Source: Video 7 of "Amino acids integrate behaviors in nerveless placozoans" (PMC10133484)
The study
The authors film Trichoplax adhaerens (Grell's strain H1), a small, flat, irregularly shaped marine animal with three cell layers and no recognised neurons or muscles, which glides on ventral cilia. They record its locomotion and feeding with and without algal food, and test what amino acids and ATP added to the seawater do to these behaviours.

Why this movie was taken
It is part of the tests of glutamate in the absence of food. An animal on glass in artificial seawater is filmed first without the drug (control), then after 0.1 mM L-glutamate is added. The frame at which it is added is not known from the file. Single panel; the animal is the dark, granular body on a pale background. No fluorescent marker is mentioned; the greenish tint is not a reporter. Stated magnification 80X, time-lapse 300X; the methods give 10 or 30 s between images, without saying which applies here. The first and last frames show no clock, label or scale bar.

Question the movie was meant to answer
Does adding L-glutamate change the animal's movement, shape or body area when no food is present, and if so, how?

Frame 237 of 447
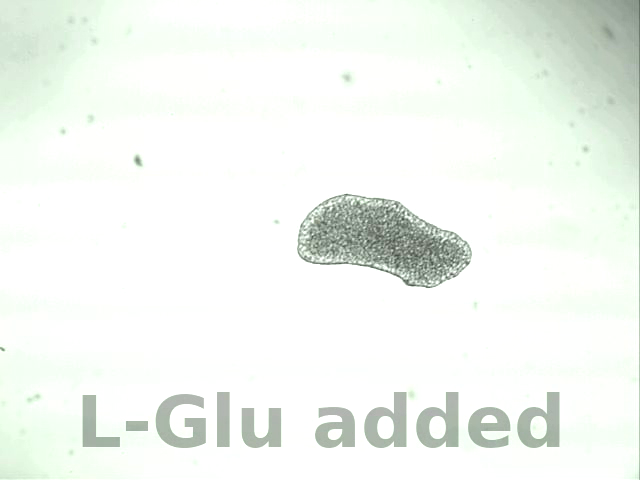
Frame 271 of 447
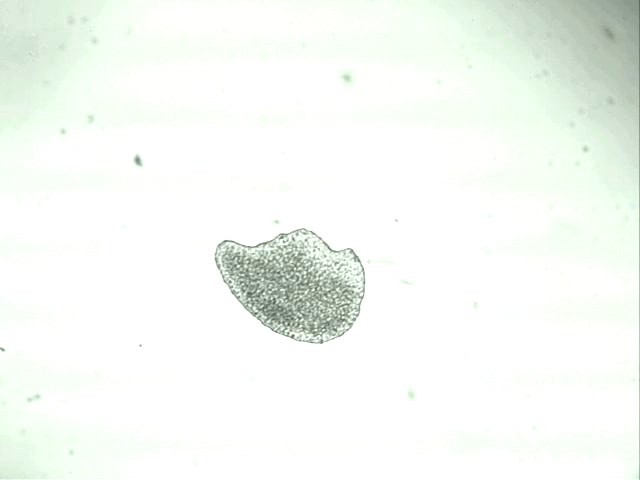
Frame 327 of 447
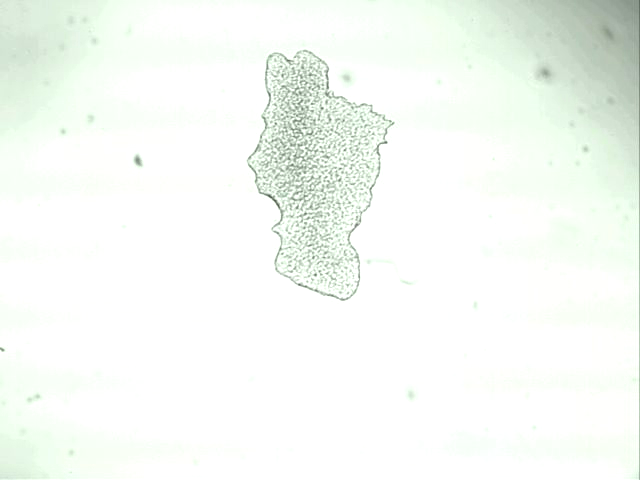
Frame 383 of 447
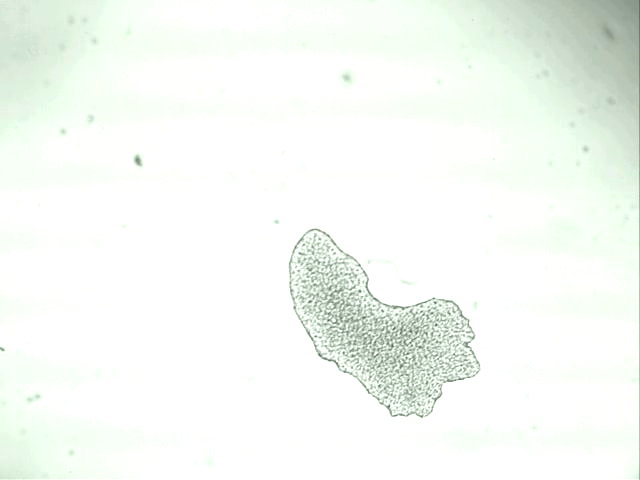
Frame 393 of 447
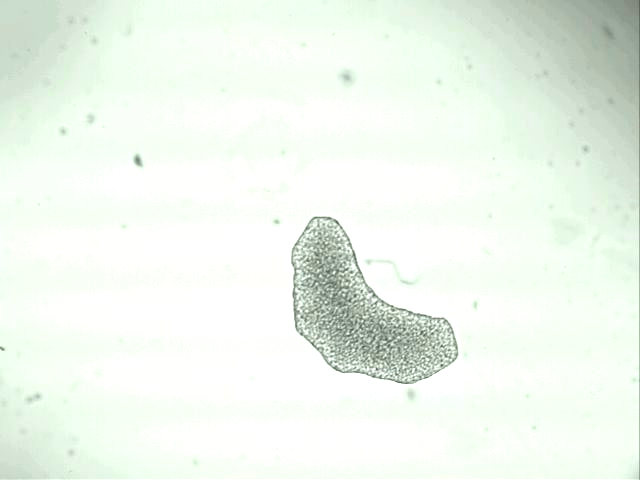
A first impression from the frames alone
Near-rhythmic stop-spread-gather cycles begin after a delay under glutamate, with no food visible. The animal keeps gliding and bending for about 25 captioned frames, then spreads four times with peaks near 258, 290, 325 and 364. The intervals are about 32, 35 and 39 frames, so they are fairly regular and lengthen slightly. Peak footprints, as measured in the notes, rise from about 1.7 to 2.4-2.7 times the untreated gliding size. In other work algae trigger a stop and flattening, so a dissolved amino acid may be enough to start a whole feeding-like cycle. The delay and regular timing suggest (inference) a slow relaxation oscillator, in which epithelial relaxation and ciliary arrest are followed by recovery, rather than a direct reflex. The full untreated episode before the caption means the cycles may have been starting anyway.

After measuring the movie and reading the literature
Glutamate alone triggers repeated feeding-like spreading, as published
One brainless Trichoplax without food stopped, spread and gathered itself four times after glutamate and once before it, exactly as the movie's own legend says; whether the timing is a true rhythm cannot be told from three intervals in one animal.

Not available in these movies: vehicle addition, washout, a second animal at 0.1 mM. Cause and rhythm therefore stay untested here.

In this one animal, four of the four claimed spreads are real. Gliding footprint is 8271 px (range 7465-8932). After the caption the animal glides for about 25 frames, then spreads with peaks at frames 257, 288, 324 and 362, at 1.68, 2.42, 2.77 and 2.55 times that size. It is nearly still while spread, glides between spreads, and gathers only to 1.48-1.76 times. Outlines are sound, no frames repeat, and no cut falls inside the series.

Several measurements go against a strong reading. One untreated episode peaks at frame 181 at 2.07 times, larger than the first spread after the caption. Growth holds for three of four spreads. The fourth is interrupted by a fast partial contraction at frames 365-368. One episode before and four after would split this way or more by chance with probability 0.15-0.22. The caption appears at a cut with changed exposure, which reverts near the end of the series, so the delay from drug addition is unknown and lighting is not excluded.

No other opened movie (0 of 5) repeats the series, and none tests this dose. On glass without drug, 0 of 4 animals spread beyond 1.7 times, at low resolution. At 3 mM the animal stays expanded, then its area swings irregularly.

Glutamate is the likeliest cause (about 85%, inference), mainly because the paper's Figure 4B shows cycles after 1 mM in all 8 rows as I read them, against 4 cycles in 3 rows before, with dose dependence in the text.

The oscillator is not supported. Peak intervals of 31, 36 and 38 frames vary by 10%, but a random restart after a 20-28 frame unresponsive time matches this in 9-37% of simulations. Onset intervals of 38, 36 and 41 do not lengthen steadily.

The observation is fully published. The video legend states one control cycle and four after glutamate. The text gives growing area, incomplete prolonged contraction and no churning, and Figure 4C plots such a staircase at 0.3 mM. A pattern generator and 6-8 min locomotor oscillations are already discussed. The nearest independent work found delayed, repetitive, food-free pauses with peptides (PMC5612019). Only interval statistics and one brief contraction remain, and one animal settles neither.

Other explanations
1. Spontaneous pauses already beginning before drug (about 9%). For: 1 full untreated episode of 2.07x; occasional cycles on clean glass in the paper; count probability 0.15-0.22. Against: 0 of 4 no-drug animals exceed 1.7x (low resolution); Figure 4B.
2. Handling, fluid exchange or brighter light after the cut (about 5%). For: exposure changes at 212 and reverts at 394, bracketing the series. Against: the untreated episode occurred at the old exposure; isomer and dose differences in the paper. This movie cannot exclude it.
3. Segmentation or splicing artefact (<1%). Against: checked outlines, no duplicates, no cut within 212-393.
4. Timing only: refractory pause-and-restart (about 60%), or pacing by the published 6-8 min locomotor rhythm (about 20%). Not separable with three intervals.

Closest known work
PMC10133484 (source, opened): same movie, four cycles after and one before, growing area; nothing in the core observation is new. Left over: interval regularity and the partial contraction in the fourth spread.
PMC5612019 (opened): nearest independent paper. Bath-applied endomorphin-like peptides slow animals at about 1.5 min, then evoke repetitive pausing, with edges of some spreading; no churning; secretory positive feedback proposed. Same delayed, repeated, food-free pause; different ligand, pausing plotted rather than area.
PMC4558020 (opened): ciliary arrest and pauses on algae, rare pauses without food. Same programme, natural trigger.
PMC12226733 (opened): placozoan glutamate receptor work; cites these responses and suggests amino-acid sensing for feeding; no such behaviour movie in passages read.
Other papers were seen only as search hits.

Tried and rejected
First segmentation picked the vignetted corner in frames 168-211 and after 394; discarded. Second caught captions in frames 7-26 and 217-235; redone with text excluded. Brightness as a thinness measure rejected across periods because exposure changes at 212 and 394. Time per frame not established: 300X means 10 s only at 30 frames/s, and the playback rate was not read. That Figure 4C is this same animal: rejected, since its label is 0.3 mM and its detailed shape differs. First control-movie script returned nothing; a lighter one worked.

